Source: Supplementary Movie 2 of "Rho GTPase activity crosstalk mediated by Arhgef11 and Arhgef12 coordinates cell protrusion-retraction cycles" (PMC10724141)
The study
The authors rapidly switch individual Rho GTPases (Rac1, Cdc42, RhoA) on in living mammalian cells while recording activity sensors, to test how these GTPases influence one another.

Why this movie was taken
It shows one perturbation-and-readout experiment in a representative Neuro-2a (mouse neuroblastoma) cell, by TIRF microscopy, which detects signal near the attached cell surface. Left panel: mTurquoise2-tagged constitutively active Rac1 lacking its membrane anchor; a chemical dimerizer (SLF'-TMP) targets it to the plasma membrane and a competitor (TMP) reverses this. Middle: mCherry-Rhotekin-GBD, a sensor that binds active Rho at the membrane. Right: cytosolic mCitrine, a control for cell volume changes. Signals are uncorrected; false colour appears to show intensity (dark blue/black low, yellow high). Frames every 20 s; printed clock runs from -05:00 to 40:00 min:s. Time zero is presumably dimerizer addition; the last frame is labelled "+Competitor". No scale bar in the frames seen.

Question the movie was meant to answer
Does the Rho sensor signal change, relative to the control, when active Rac1 is targeted to the membrane and when the competitor is added?

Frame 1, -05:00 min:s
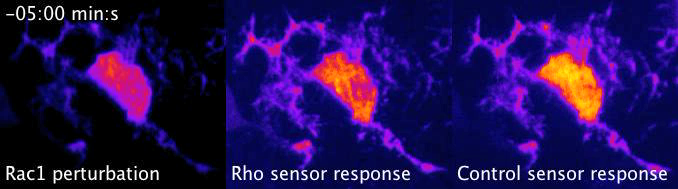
This Neuro-2a cell is in its resting state before time zero: its active Rac1 is presumably still soluble and away from most of the membrane partners it would need to signal. Rho GTPases normally cycle between GDP- and GTP-bound forms and act mainly at the plasma membrane, where Rac1 drives branched actin and protrusion, while RhoA drives formins and, through ROCK, myosin contraction. The two pathways influence each other through shared GEFs, GAPs and effectors. Here the Rac1 is locked on but has no membrane anchor, so the dimerizer should switch on its signalling by changing its location, and the competitor should release it.

The cell has a thick body and thin, branched processes, including a long one ending in a small swelling. All three proteins are strongest under the body and weaker in the processes. Because the Rho sensor closely matches the cytosolic control, much of its signal here probably reflects how much cytoplasm lies within the TIRF layer, with any sensor bound to basal active Rho hidden within it. Rac1 also follows this pattern, as expected for a soluble protein. A Rho response would therefore have to appear as a sensor change that the control does not share.

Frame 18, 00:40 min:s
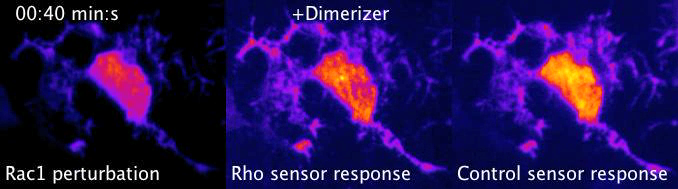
Active Rac1 is just starting to move onto the attached membrane. Its signal under the body stays flat, within about 1%, through the five minutes before the dimerizer, whose label appears at 00:20. By 00:40 it has risen about 4%, small but already outside its earlier fluctuations. The drug must first enter the cell and link Rac1 to its membrane anchor. In systems of this type, the SLF' end binds an FKBP variant and the TMP end binds eDHFR; an earlier construct of unanchored active Rac1 carried the FKBP variant (PMC7710677). Recruitment typically takes tens of seconds to minutes, so a first trace here is plausible.

The Rho sensor stays at its earlier level, with only small patches under the body shifting, probably through local changes in adhesion or cytoplasm near the membrane. The cytosolic control has drifted down by about 3% during the baseline, before any Rac1 recruitment, so a slow fall in the control alone should not be read as a Rac1 effect. The branched processes keep their layout, which argues that constitutively active but unanchored Rac1 is not driving ongoing shape change.

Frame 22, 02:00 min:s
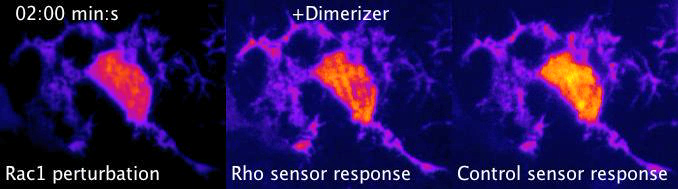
Active Rac1 now appears to be accumulating at the attached membrane, as expected once the dimerizer enters the cell and links Rac1 to its anchor. Its signal rises gradually and in one direction over these 80 seconds, both under the body and in the thin, branched region beside it. The cytosolic control stays nearly level, so more cytoplasm entering the TIRF layer is unlikely to explain the gain. The rise is modest and has not levelled off, so recruitment is probably still incomplete.

The Rho sensor has not clearly followed. Its pattern under the body becomes somewhat more streaked and a small bright spot fades, but there is no sustained overall change relative to the control. The cell outline and processes also hold, with no clear Rac1-driven protrusion. Any effect on Rho may need more Rac1 at the membrane, or time for effectors and Rho GEFs or GAPs to act; a small change could also be hidden by the sensor's large cytosolic signal.

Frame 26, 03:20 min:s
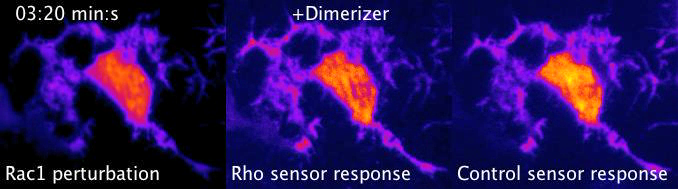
Active Rac1 keeps building up at the attached membrane, and active Rho appears to be starting to follow. Rac1 climbs steadily across these 80 seconds to about a third above its starting level under the body, and the thin, branched region beside the body gains proportionally more. That makes sense: thin regions hold little cytoplasm for their membrane area, so moving Rac1 from cytosol to membrane should show there clearly. The rise has not levelled off, so the dimerizer is probably still entering the cell and linking more Rac1 to its anchor.

The Rho sensor leaves its baseline range at about 02:20 and by 03:20 is about 6% up under the body, with a larger gain in the thin region beyond the neck. The control meanwhile slips by a few percent under the body and gains only slightly in the thin region, so extra cytoplasm is a poor explanation. The Rho gain is small and patchy but keeps its direction from frame to frame, which a real response should do. It trails Rac1 by roughly a minute or more, leaving time for Rac1 to engage effectors or Rho GEFs and GAPs. The body outline and main processes hold, without clear protrusion or contraction.

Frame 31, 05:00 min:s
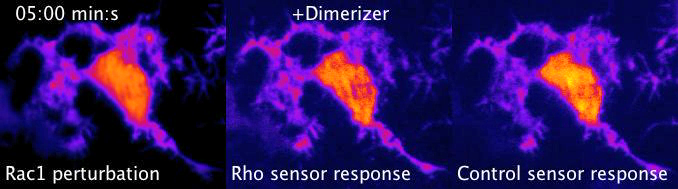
Active Rac1 is still moving onto the attached membrane, and its distribution now looks less like that of a soluble protein. Its signal rises gradually under the body and becomes smoother, filling in toward the margins, while the Rho sensor and cytosolic control stay mottled there. A soluble protein is dimmer where organelles or gaps in adhesion displace cytoplasm from the TIRF layer; membrane-bound Rac1 should be less affected, so this divergence supports recruitment. Rac1 also gains strongly in the thin, branched regions on both sides of the body, where the control rises only a little.

The Rho response is growing too. The sensor is about 10% above baseline under the body and about a quarter above it beyond the neck, while the control under the body stays level across this interval. Membrane Rac1 is therefore raising active Rho rather than suppressing it, probably through a Rho GEF, although no GEF is imaged here. The small control gain beyond the neck shows that thin membrane there is also thickening or attaching more closely, as Rac1-driven actin assembly could cause. The body outline and main processes hold, so there is no clear contraction.

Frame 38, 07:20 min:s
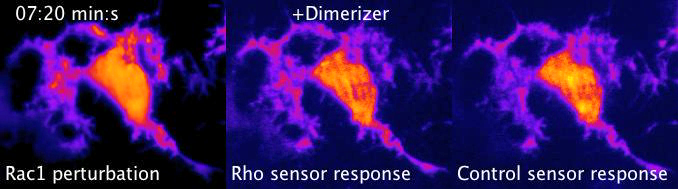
Active Rac1 is still accumulating at the attached membrane and is concentrating in local patches within the thin, branched regions on both sides of the body, with the largest in the fan beside the upper body. Beyond the neck, short, elongated patches stand out from about 05:20. Some persist for a minute while changing shape; one near the neck fades as another forms close by. The Rho sensor gains more inside these patches than around them, and the control also gains there, but less. Part of the patch signal is therefore probably extra membrane and cytoplasm in the TIRF layer, as in small folds or ruffles driven by Rac1 and actin, and the larger sensor gain suggests that active Rho rises where Rac1 is densest.

The thin membrane beyond the neck and its lower branch also cover more of the surface in the control, mostly by about 06:40, as gaps in the network fill in. That fits Rac1-driven spreading of thin, attached membrane, although actin is not imaged. Under the body the Rho sensor keeps climbing, to about 14% above baseline, while the control slips slightly. The body and main processes hold their layout, without clear contraction.

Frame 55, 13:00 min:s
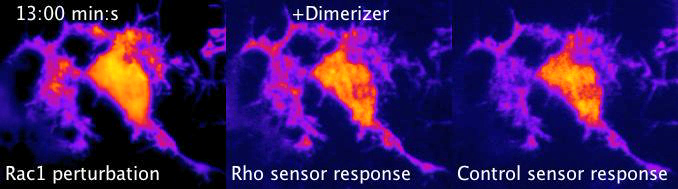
Active Rac1 recruitment under the body peaks at about 10:40, at roughly twice its starting level, then starts to slip, suggesting that available anchors or Rac1 have become limiting. Beyond the neck, the Rac1 patches fuse and are largest near 09:20, shrink by about 11:20, and are building again by 13:00. This turnover over minutes fits ruffles or folds that form and subside better than fixed clusters, though actin is not seen here. In another Neuro-2a cell of this study, imaged with labelled actin, Rac1 recruitment makes an actin-rich lamellipodium flare from a neurite branch over the same period, which supports that reading. One of two gaps low in this thin membrane also fills in by about 10:20.

The Rho response reaches its maximum about a minute after Rac1. The sensor is about 23% above baseline under the body at 11:40 and about 60% above it in the thin regions, where the control gains only about 20 to 25%; under the body the control has slowly fallen. A rising sensor cannot come from bleaching, so active Rho has probably increased at the membrane. Known Rac1 signalling through PAK would instead inhibit RhoA (PMC7380942), so another route, such as a Rho GEF, must dominate here. There is no clear contraction.

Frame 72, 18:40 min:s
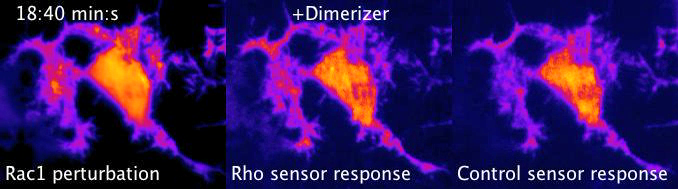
Active Rac1 at the membrane is past its peak: its signal under the body falls slowly, by about a tenth over this interval, while the dimerizer is still present. Bleaching, or slow loss of Rac1 or anchor from the attached membrane, could explain that. Beyond the neck, the Rac1 patches behave in two ways. Those nearest the neck keep breaking up and re-forming, while a central one persists for the whole interval, changing mainly in shape. That weakens my earlier preference for short-lived ruffles throughout; the lasting patch may be a stable fold, a firmly attached site or a Rac1 cluster. The thin membrane also continues to remodel, as its far lower part draws into a more compact branch with a spiky tip.

Active Rho stays raised. The sensor dips only slightly under the body, in step with the control, so its ratio to the control holds at roughly 40% above the resting value. In the upper process the ratio rises late, after the body response has levelled off, so the response is not uniform across the cell. The body outline barely changes, so the added Rho activity has not produced obvious contraction.

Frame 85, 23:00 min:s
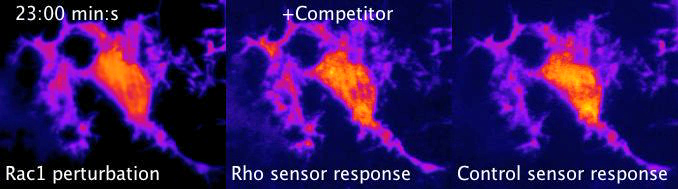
Active Rac1 is now leaving the attached membrane, as expected if the competitor (TMP) occupies eDHFR and breaks the dimerizer link. From the competitor label at 20:20, Rac1 falls steadily under the body, by about 15% by 23:00, and becomes mottled again, reversing the smooth pattern that marked recruitment. The persistent patch beyond the neck fades too, and no dense Rac1 patch remains by about 23:20. The thin membrane there opens wider gaps but still covers about as much surface as before, so it is reorganising rather than clearly retracting.

Active Rho follows. The sensor declines steadily under the body, by about 6%, while the control holds close to its level just before competitor, so the gap between them narrows because the sensor falls. The control and Rho sensor both step up for one frame as the competitor is added, probably a brief effect of the addition near the attached surface; this is not a recovery of the control. The upper branch point keeps a strong sensor signal, peaking near 21:40, so Rho activity there outlasts the decline elsewhere. A sensor fall soon after Rac1 starts to leave supports reversible Rac1-to-Rho activation.

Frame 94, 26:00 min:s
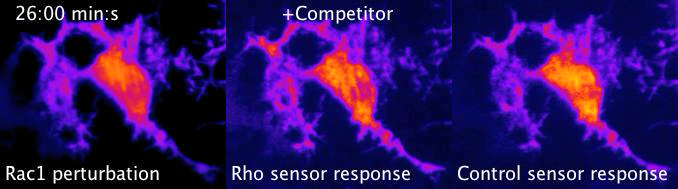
Active Rac1 keeps leaving the attached membrane, gradually over these three minutes, so the competitor has not yet finished displacing it or the freed protein is still redistributing. Its signal falls under the body, most visibly in the half toward the long process, while the control there changes little; loss of cytoplasm from the TIRF layer therefore cannot explain the decline. Beyond the neck, the remaining dense Rac1 area breaks up and fades to a lacy network.

That thin membrane still covers about as much surface beyond the neck, but its lower branch starts to shrink from about 25:00. The same branch briefly extends a fine, filopodium-like spike at about 25:00, showing that local protrusion continues as recruited Rac1 falls.

The Rho sensor falls by a further 5% or so under the body, clearly more than the control, and its small bright spots at the far lower branch dim, but the upper branch point stays strong. This fits active Rho declining about a minute behind Rac1: under the body Rac1 has lost half of its total fall by about 23:40 and the sensor half of its fall by about 24:40.

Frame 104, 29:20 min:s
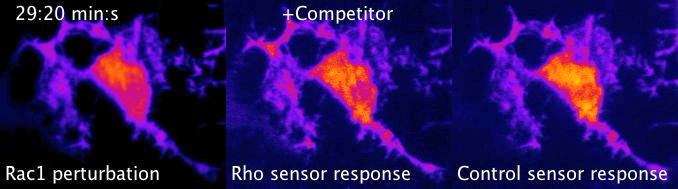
Active Rac1 is still leaving the attached membrane, but more slowly. Over these three minutes its signal falls by less than a tenth under the body, mainly in the half toward the long process, while the control stays nearly level. Most of the competitor-sensitive pool has probably been released. Beyond the neck, the last dense Rac1 area weakens and spreads into thin network membrane.

Active Rho is close to its resting level again under the body: the sensor falls about 5% more and by 29:20 is back at its value before the dimerizer. It also dims slightly at the upper branch point, where it had stayed strong, while the control there shows no sustained change. The ratio of sensor to control remains somewhat above its starting value mainly because the control has been drifting down throughout, so that remainder is weak evidence for lasting Rho activity.

The cell edge remains active despite the Rac1 loss. By 28:20 a thin process projects outward from the upper process in the control, while the lacy membrane fan beside the upper body persists without clear spreading. The cell's own Rac1 or Cdc42 may drive the new projection. The lower branch continues to shrink, so protrusion and withdrawal occur side by side.

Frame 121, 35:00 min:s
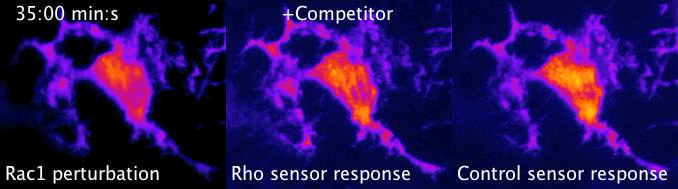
Active Rac1 release is nearly complete: its signal under the body changes little over these six minutes. A bright spot now stands out at the base of the long process, where the Rho sensor and control are also bright, so Rac1 again partly follows the cytoplasm, as a soluble protein should.

The main change is in the thin membrane beyond the neck. It becomes sparser, and by 35:00 its middle has largely emptied in all three channels, leaving a compact patch near the neck and a separate-looking lower branch. Surface covered by this membrane is now close to its value before the dimerizer, and the lower branch covers less. Its expansion during recruitment and loss after release fit Rac1-dependent spreading with a delay of several minutes, although spontaneous remodelling or lifting out of the TIRF layer could look similar. Retraction is not general, since the process projecting from the upper process persists.

The Rho sensor falls only slightly under the body, in step with the control, and becomes more streaked. Its small bright spot at the lower branch strengthens by 35:00 without an equal control gain, perhaps marking local Rho activity as that membrane withdraws.

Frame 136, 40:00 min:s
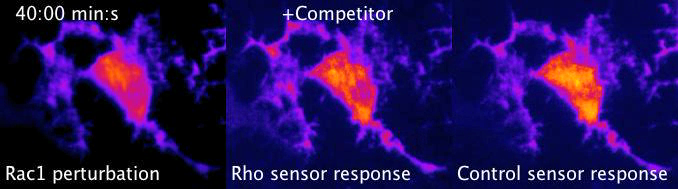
Active Rac1 now appears to have settled at its post-competitor level: its signal under the body barely changes over these five minutes, and the spot at the base of the long process fades only late. It stays about 15% above its starting level under the body and more than twice as high in the thin membrane, so some Rac1 probably remains recruited. The Rho sensor also holds steady, slightly below where it began. Across the movie, the sensor's rise of about 23% under the body after Rac1 recruitment and its full loss after release fit reversible Rac1-to-Rho activation, although this is one uncorrected cell and the control drifted down by about 18%.

The thin membrane beyond the neck regains faint lacy strands that reconnect it toward the lower branch, but the surface it covers does not recover. Retraction after Rac1 loss therefore remains a reasonable reading, with some spontaneous remodelling or reattachment within the TIRF layer on top. The Rho sensor's small spot at that branch dims after about 36:40, so any local Rho activity was temporary. The projection from the upper process thins, and the fan beside the upper body becomes sparser, showing that peripheral remodelling continues without substantial Rac1 redistribution.

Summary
Active Rac1 without a membrane anchor stays largely soluble until the dimerizer links it to the plasma membrane, where it can reach effectors and Rho regulators. Before time zero, all three proteins mostly follow the cytoplasm near the attached surface. Dimerizer is labelled from 00:20; Rac1 starts to accumulate by 00:40, becomes smoother under the body and stronger in the thin regions, and peaks near 10:40 at about twice its starting level, then slips. The Rho sensor follows about a minute behind, rising from about 02:20 to a maximum near 11:40: about 23% above baseline under the body and about 60% in thin regions. Rac1 patches form beyond the neck from about 05:20 and are largest near 09:20, as thin membrane there covers more surface. After competitor, labelled from 20:20, Rac1 falls, and the Rho sensor follows back to baseline by about 29:20. Rac1 does not fully return, especially in thin membrane. The body never clearly spreads or contracts, but thin membrane beyond the neck expands and, after several minutes' delay, withdraws.

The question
Yes, in this cell. The Rho sensor itself rises after Rac1 recruitment while the control falls slowly under the body and gains much less in thin regions; the ratio of the two climbs by about 40%. The frames at 05:00 and 13:00 show the rise. After competitor the sensor falls while the control holds or drifts down, as at 26:00 and 29:20. The control does not recover after competitor. Its decline begins before dimerizer, so part of the ratio change could be loss of mCitrine signal; the authors note such a reduction only for mCitrine. Neither that loss nor bleaching can produce the sensor's rise and fall. Reversible Rho activation by Rac1 is well supported here, though sizes are estimated from displayed intensity in one uncorrected cell. The movie does not show which Rho isoform is involved, or how; elsewhere Rac1 can inhibit RhoA through PAK (PMC7380942).

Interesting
The Rho sensor gains more inside dense Rac1 patches than around them, and stays high longest at the upper branch point. Local Rac1 may recruit a Rho activator there, but extra membrane contributes, because the control also gains somewhat. Confidence is moderate. Imaging a candidate Rho GEF with a membrane marker during recruitment, and repeating with inactive Rac1, would test this.

Rac1 concentrates in patches beyond the neck; one persists for minutes, while others break up and re-form. They could be ruffles, folds, adhesion sites or Rac1 clusters. In another Neuro-2a cell of this study, Rac1 recruitment raises an actin-rich lamellipodium at a neurite branch that collapses after competitor, which favours ruffles. Imaging the patches with membrane, F-actin and paxillin markers, with or without Arp2/3 inhibition, would distinguish these.

Locked-on Rac1 spreads the thin membrane beyond the neck but not the body. Raised Rho might oppose protrusion of the body, or Rac1 effectors or adhesion might be limiting there. The difference is fairly clear; its cause is a guess. Repeating recruitment in many cells with Rho or ROCK inhibited, and on different adhesive substrates, would test this.

